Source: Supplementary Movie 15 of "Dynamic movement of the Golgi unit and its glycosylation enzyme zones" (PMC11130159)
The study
The authors tag endogenous glycosylation enzymes by CRISPR/Cas9 knock-in in human cell lines and use super-resolution microscopy to study where the enzymes lie in the Golgi and how they behave over time.

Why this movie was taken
It is a FRAP experiment on XYLT2, a glycosaminoglycan-synthesising enzyme, in a live XYLT2-Halo knock-in Caco2 cell. Magenta is XYLT2-Halo (Janelia Fluor 549 ligand; cells were incubated with ligand and cycloheximide for 1 h). Green is transfected mNeonGreen-golgin84 according to the on-screen label (the matching figure legend says mNeonGreen-giantin), marking the rim of what the authors call a Golgi unit. Single panel, 2D Airyscan, one image per minute, printed clock 1 to 30 min, scale bar 2 µm, playback x300. About 2 min after imaging starts, the magenta signal is bleached with a 561 nm laser around the blue rectangle. By the figure legend's convention, arrowhead: bleached single unit; horizontal arrow: bleached unit in a cluster; vertical arrow: unit in the non-bleached region.

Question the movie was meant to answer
What happens to the XYLT2 signal after bleaching, in a single unit and in a clustered unit?

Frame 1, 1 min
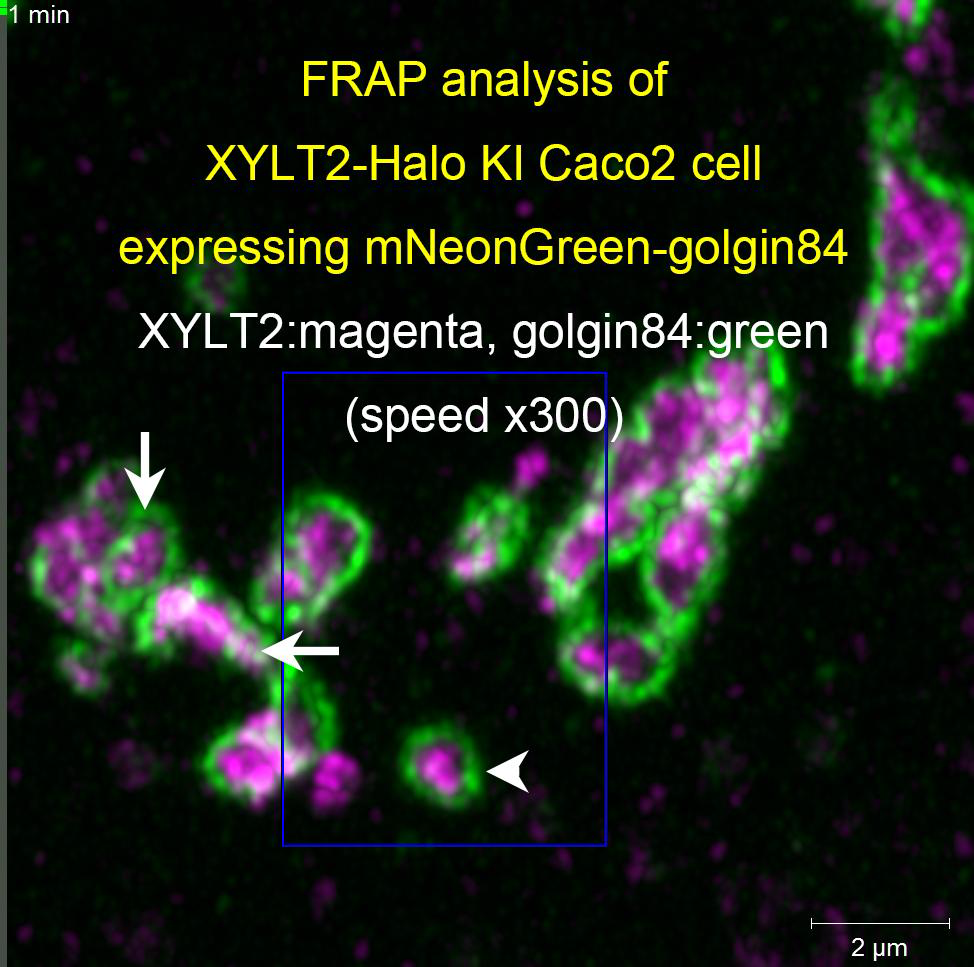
The Golgi of this Caco2 cell is spread out as discrete units, each a patch of cisternal membrane whose rim carries the golgin tether (golgin84 by the label, giantin by the legend) and whose interior holds XYLT2. XYLT2 is a membrane-anchored enzyme that adds the first xylose to proteoglycan core proteins, the step on which glycosaminoglycan chains are built. Golgins of this kind are known to help capture vesicles at cisternal rims.

The experiment asks whether enzyme molecules stay in their unit or exchange with others. Because cycloheximide was given with the Halo ligand, new synthesis should contribute little, so recovery would have to come from XYLT2 already labelled elsewhere, either diffusing through continuous membrane or arriving in carriers.

The cell is still unbleached, and XYLT2 is present in units both inside and outside the target region. The arrowhead unit, about 1.2 µm across, stands alone with a closed golgin rim around its XYLT2 core. The horizontal-arrow unit touches neighbours in a cluster that extends beyond the region, so it has a possible nearby supply, although contact in one optical plane does not prove membrane continuity. Sparse XYLT2 puncta between units may be transport carriers, but some could be background.

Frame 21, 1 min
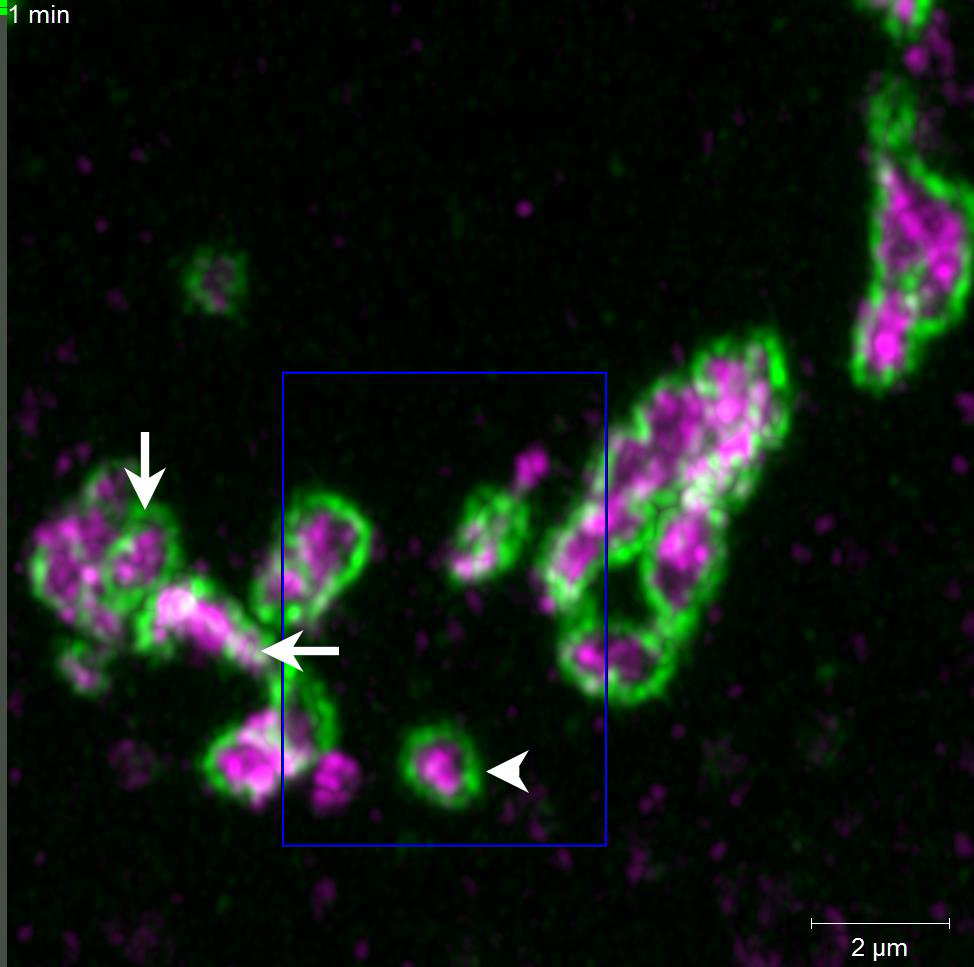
The Golgi has not changed: this is the same moment at 1 min, still before the bleach, so it tells us nothing yet about XYLT2 movement. With the title gone, the large cluster beside the target region can be seen in full. Several XYLT2-rich compartments sit side by side there, separated and bordered by golgin, and the cluster crosses the region's edge. Part of it should therefore keep fluorescent enzyme and could resupply the bleached part, if the membranes connect or exchange carriers.

One refinement to the earlier note: the horizontal-arrow unit lies at the region's edge, largely outside the drawn outline, so how fully it is bleached must be judged from the post-bleach frames.

Two compact XYLT2 bodies within the region have little or no golgin around them. They may be Golgi membrane whose rim lies out of this plane, or carriers or degradative compartments holding the enzyme; a single plane cannot tell.

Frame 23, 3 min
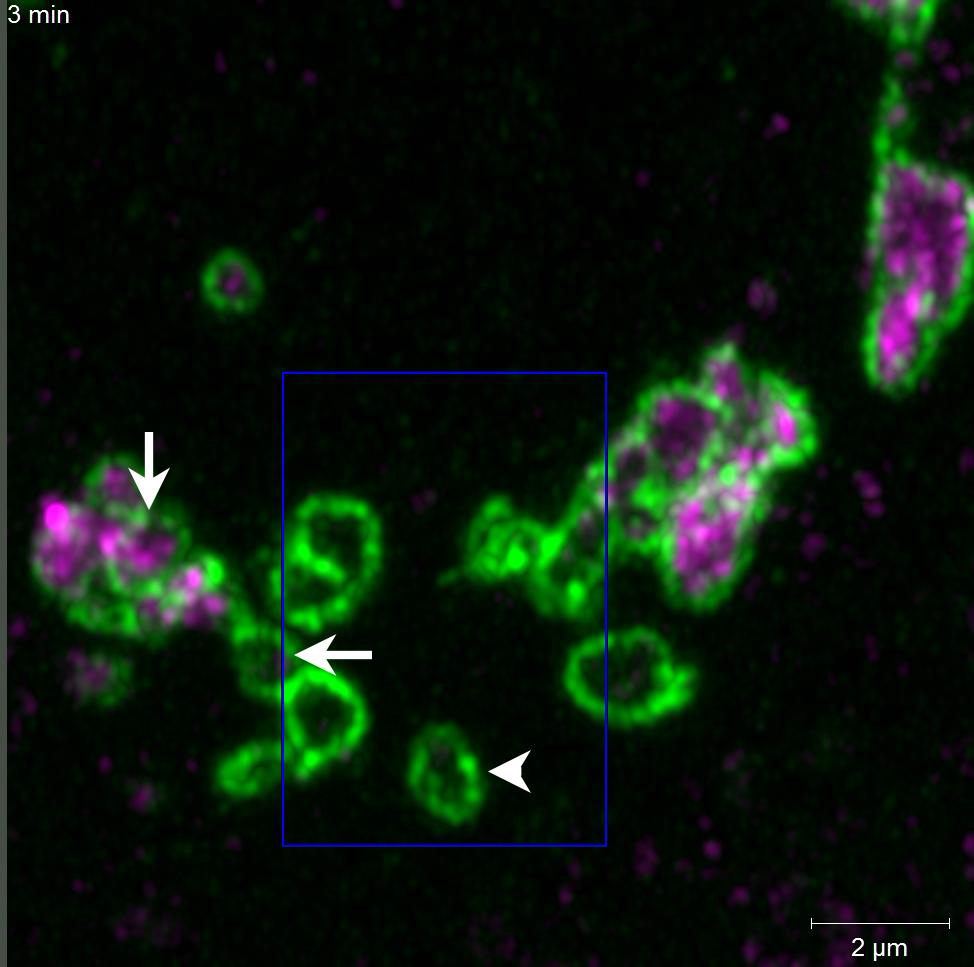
The bleach has destroyed the dye on XYLT2 without dismantling the Golgi. At 2 min, units in and around the target region have lost nearly all enzyme signal, yet their golgin rims persist, so dark interiors mean bleached molecules rather than lost membrane. The two golgin-poor XYLT2 bodies simply vanish. The horizontal-arrow unit is bleached too, although it lies mostly outside the outline. Several units straddling the edge went dark throughout, through spread of the bleach, rapid mixing within each unit, or both.

Compartments farther from the region keep their XYLT2, but in the right-hand cluster those nearest the edge are dimmed: they fall from about three quarters to roughly 0.4-0.5 of the brightest compartment. These steep differences argue against fast, free mixing throughout a cluster. The horizontal-arrow unit stays joined by golgin-positive membrane to the unbleached left cluster, and at 3 min a faint XYLT2 speck appears in it, possibly early resupply but near background; the arrowhead unit remains almost empty.

The Golgi is also rearranging: a small bleached unit has moved against the right-hand cluster, while the curved bleached unit below no longer joins that cluster in this plane. Contact could aid exchange, but does not show fusion.

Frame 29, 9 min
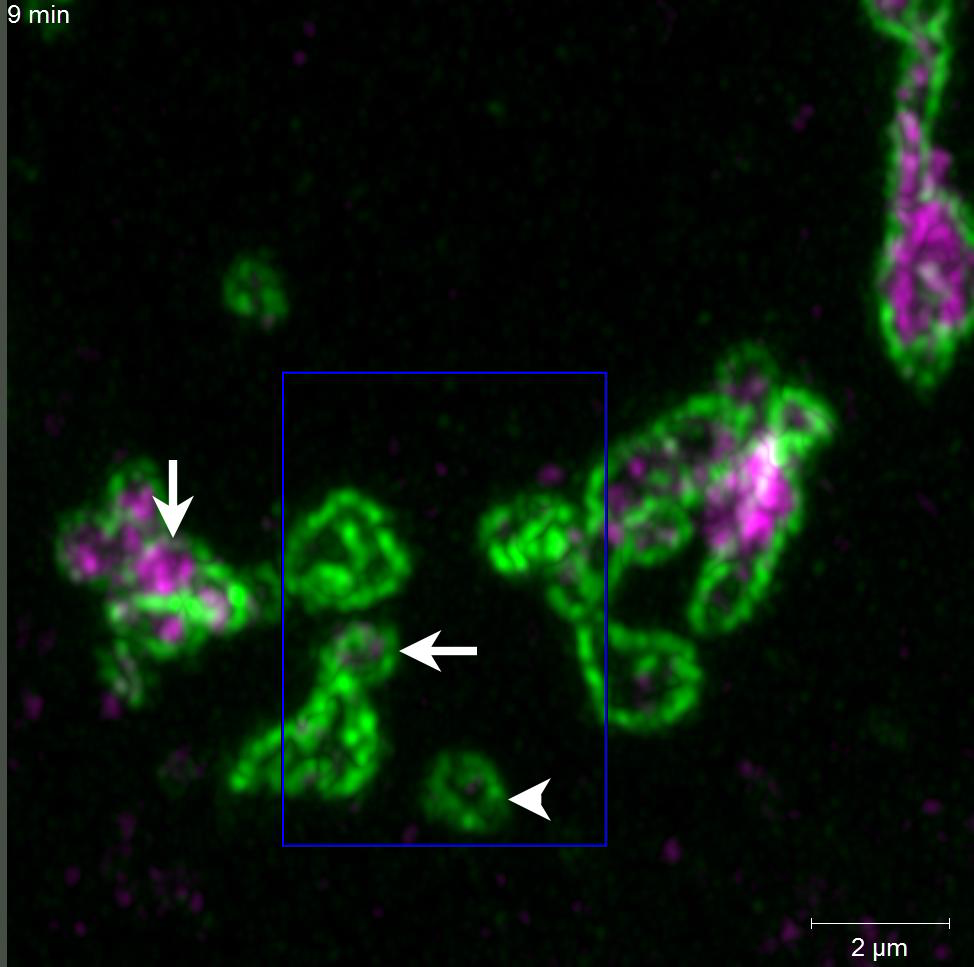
Fluorescent XYLT2 is returning to the bleached clustered unit but not to the isolated one, which suggests that supply depends on a link to unbleached Golgi. The horizontal-arrow unit has stayed joined to the left cluster since the bleach, and its XYLT2 climbs to about 40% of that cluster's average by 6 min, when the enzyme itself forms a chain of patches along the golgin-rimmed connection. By 9 min the unit has pulled away and lies against bleached neighbours, yet keeps this signal. A continuous tubule could have passed enzyme across; short-range carriers would look similar. The arrowhead unit stays at background, with only a faint speck at 9 min.

Proximity alone is not enough: the large bleached unit near the same cluster remains dark. On the other side, the curved bleached unit regains a thin golgin-positive link toward the right-hand cluster, but holds only weak XYLT2 specks. Inside that cluster, the compartments nearest the bleached edge were dimmed rather than emptied by the bleach. Their XYLT2 becomes patchier but does not catch up: the larger one stays at about a quarter of the brightest compartment, so mixing between them takes longer than these minutes.

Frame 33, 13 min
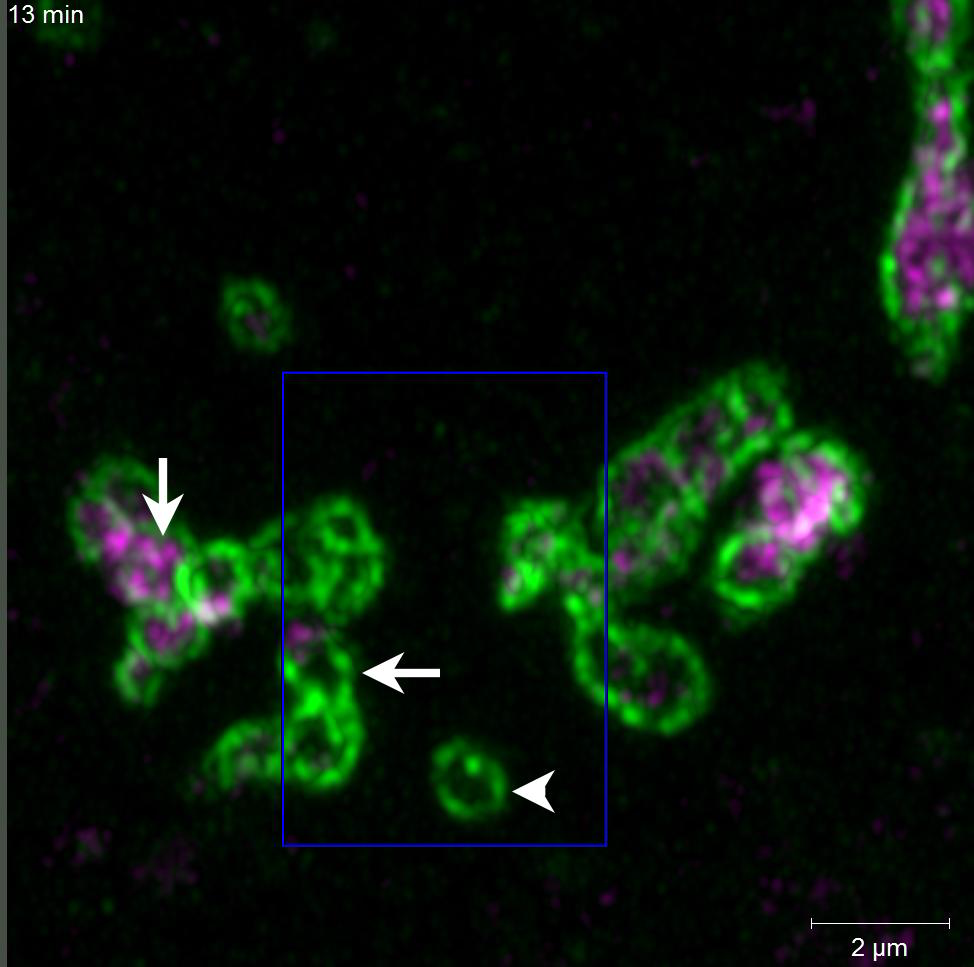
XYLT2 recovery in the clustered unit peaks and then stalls, while the Golgi membranes keep rearranging. At 10 min, just after losing its visible connection to the unbleached cluster, the horizontal-arrow unit is at its fullest so far, at about 70% of that cluster's average; it then falls to roughly half by 12 to 13 min, and at 13 min the signal sits mainly at its upper end. This fits a limited delivery rather than a continuous supply, although tilting through the focal plane could produce the same rise and fall. The bleached units it leans on now show weak XYLT2, about a tenth of the cluster's level, so some enzyme may be passing further along the chain.

The isolated arrowhead unit remains a closed golgin ring with an empty core. Its 9-min speck did not last, so it was probably not resupply.

In the right-hand cluster, two elongated compartments draw apart, one rich in XYLT2 and the other sparsely filled. Their persistent difference argues against rapid mixing between neighbours. Clearer specks appear in the linked, curved bleached unit and its golgin-positive neck at 12 to 13 min. At 13 min, a golgin-positive bridge joins the left cluster to the large bleached unit, which is still nearly empty of XYLT2: a possible new route, with no clear transfer yet.

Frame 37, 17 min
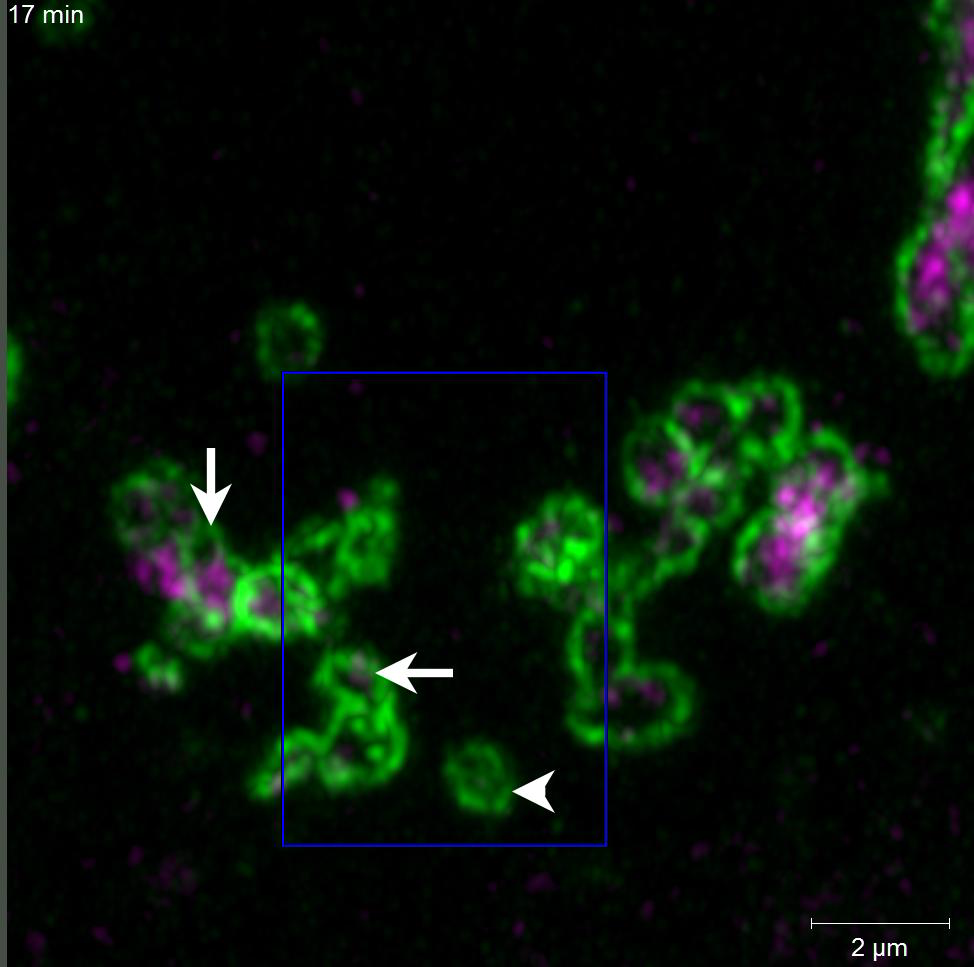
XYLT2 is still not spreading evenly through the bleached Golgi, even where units stay linked. The horizontal-arrow unit holds its enzyme as a compact patch, clearest inside the golgin rim at 15 to 16 min, when the unit averages about 60% of the left cluster, and weaker at 17 min. It keeps what it gained earlier but does not fill. The patch could be a retained enzyme domain or a carrier lying against the unit. Its bleached neighbours hold scattered XYLT2 that is still slowly increasing, to nearly a fifth of the cluster's level.

Golgin-negative XYLT2 puncta lie near bleached membranes, including one just above this unit and one beside the large bleached unit at 16 min. They are candidate carriers, but at one image per minute neither their origin nor any fusion can be followed.

The small ring bridging the left cluster to the large bleached unit holds XYLT2 in its interior, yet the large unit beyond it stays nearly empty: adjacency does not ensure rapid filling. In the right-hand cluster, the long, sparsely filled compartment resolves into several golgin-rimmed rings, each with some XYLT2, through remodelling or a change of viewing angle; the curved unit linked to it reaches about a third of the left cluster's level at 17 min. The isolated arrowhead unit remains empty.

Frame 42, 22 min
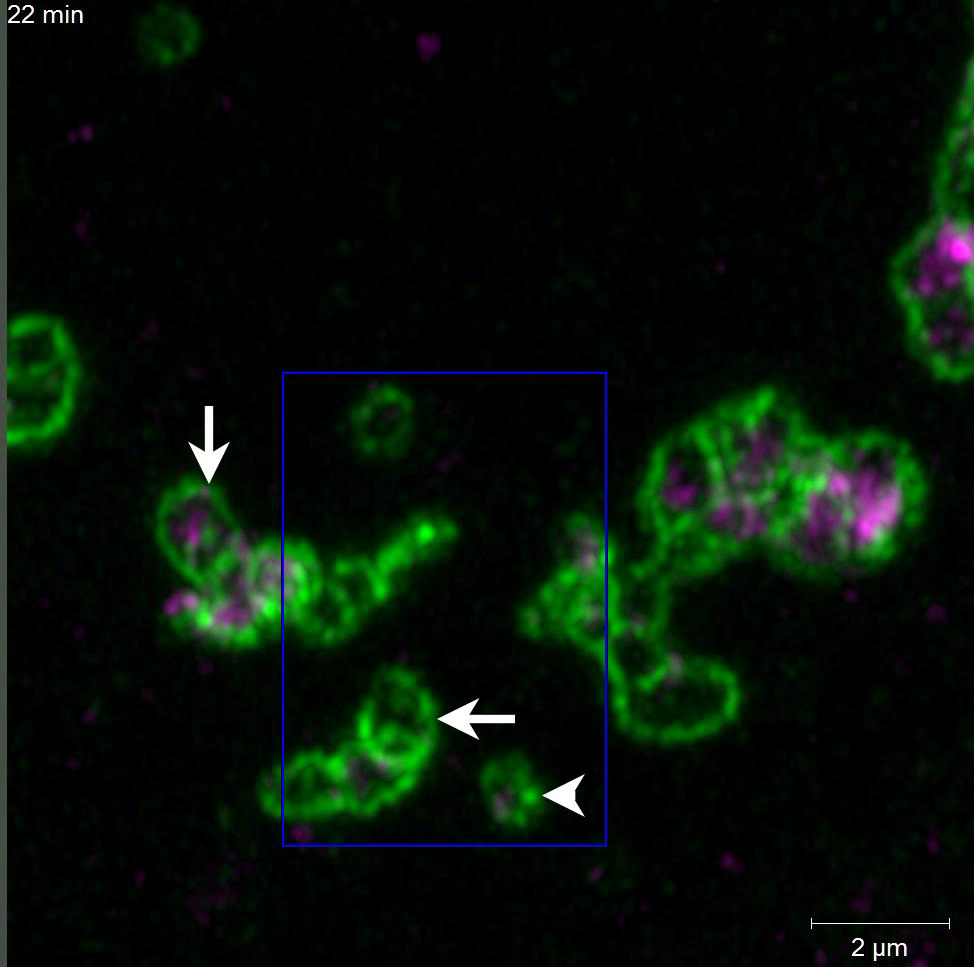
Recovered XYLT2 fades from one clustered unit while it peaks in another. The horizontal-arrow unit's patch is gone by 18 min, when the unit is an open golgin ring, and only faint, changing signal follows through 22 min. The adjoining bleached units keep modest XYLT2 throughout, about a fifth of the left cluster's level, so enzyme may have passed to them, though rotation through the focal plane or a departing carrier could also account for the loss. This weakens the earlier idea of a stably retained domain.

On the other side, the curved bleached unit joined by a neck to the right-hand cluster reaches its clearest XYLT2 at 18 to 19 min, about half the left cluster's level and placed where the neck enters, as expected if enzyme arrives through the link. It drops to about a fifth by 20 to 22 min. The right cluster compacts, and its far compartment remains richest.

XYLT2 still drops sharply along the left cluster: the bridging ring packs closer to the enzyme-rich compartments and holds diffuse XYLT2, while the large unit beyond it narrows, probably turning edge-on, and stays nearly empty.

The isolated arrowhead unit shows faint XYLT2 at 21 min and clearer specks at 22 min as its rim becomes less regular. This could be carrier delivery, but must persist to count as recovery.

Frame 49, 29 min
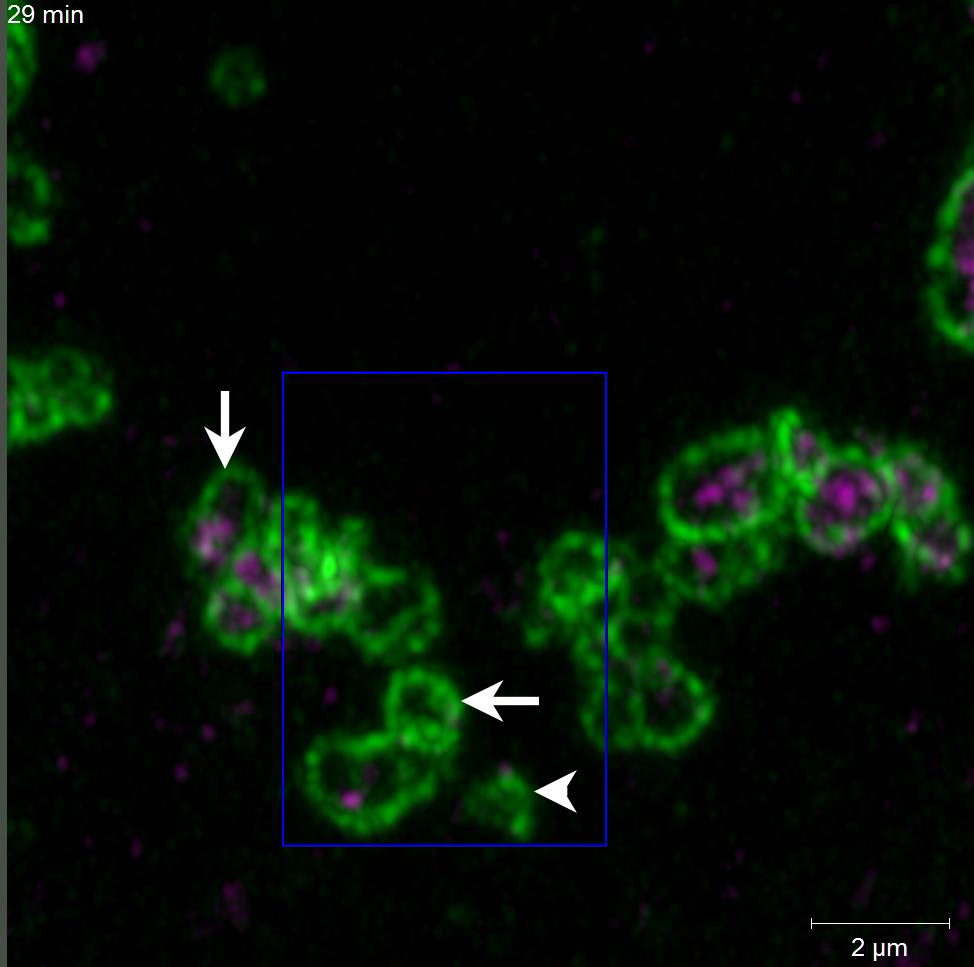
Recovery remains sparse and unsteady, but the clustered bleached membranes still show more of it than the isolated unit. The horizontal-arrow unit is nearly empty at 23 min, shows XYLT2 patches at 24 to 25 min and smaller ones at 26 to 28 min, then only weak signal at its edge at 29 min. The two bleached units below it come to look like one larger ring: an internal golgin-positive partition, still seen at 24 to 25 min, is gone by 28 min, by fusion or rotation. A compact XYLT2 spot sits in the ring at 26 and 29 min but is almost absent at 28 min. Intermittent carriers or small enzyme domains crossing the focal plane would both fit. The arrowhead unit's specks flicker after 22 min, visible again at 24 min and absent by 28 min; the one at its margin at 29 min is too brief to count as recovery.

A small golgin ring moves down and docks onto the large bleached unit, which nevertheless stays nearly empty, so docking again brings little enzyme. The right-hand cluster spreads into distinct rings with XYLT2 cores, and from about 27 min its far compartment no longer dominates, mainly because its own signal falls. Dye loss through imaging, a changed view or redistribution could each contribute, so this is not clear evidence of mixing.

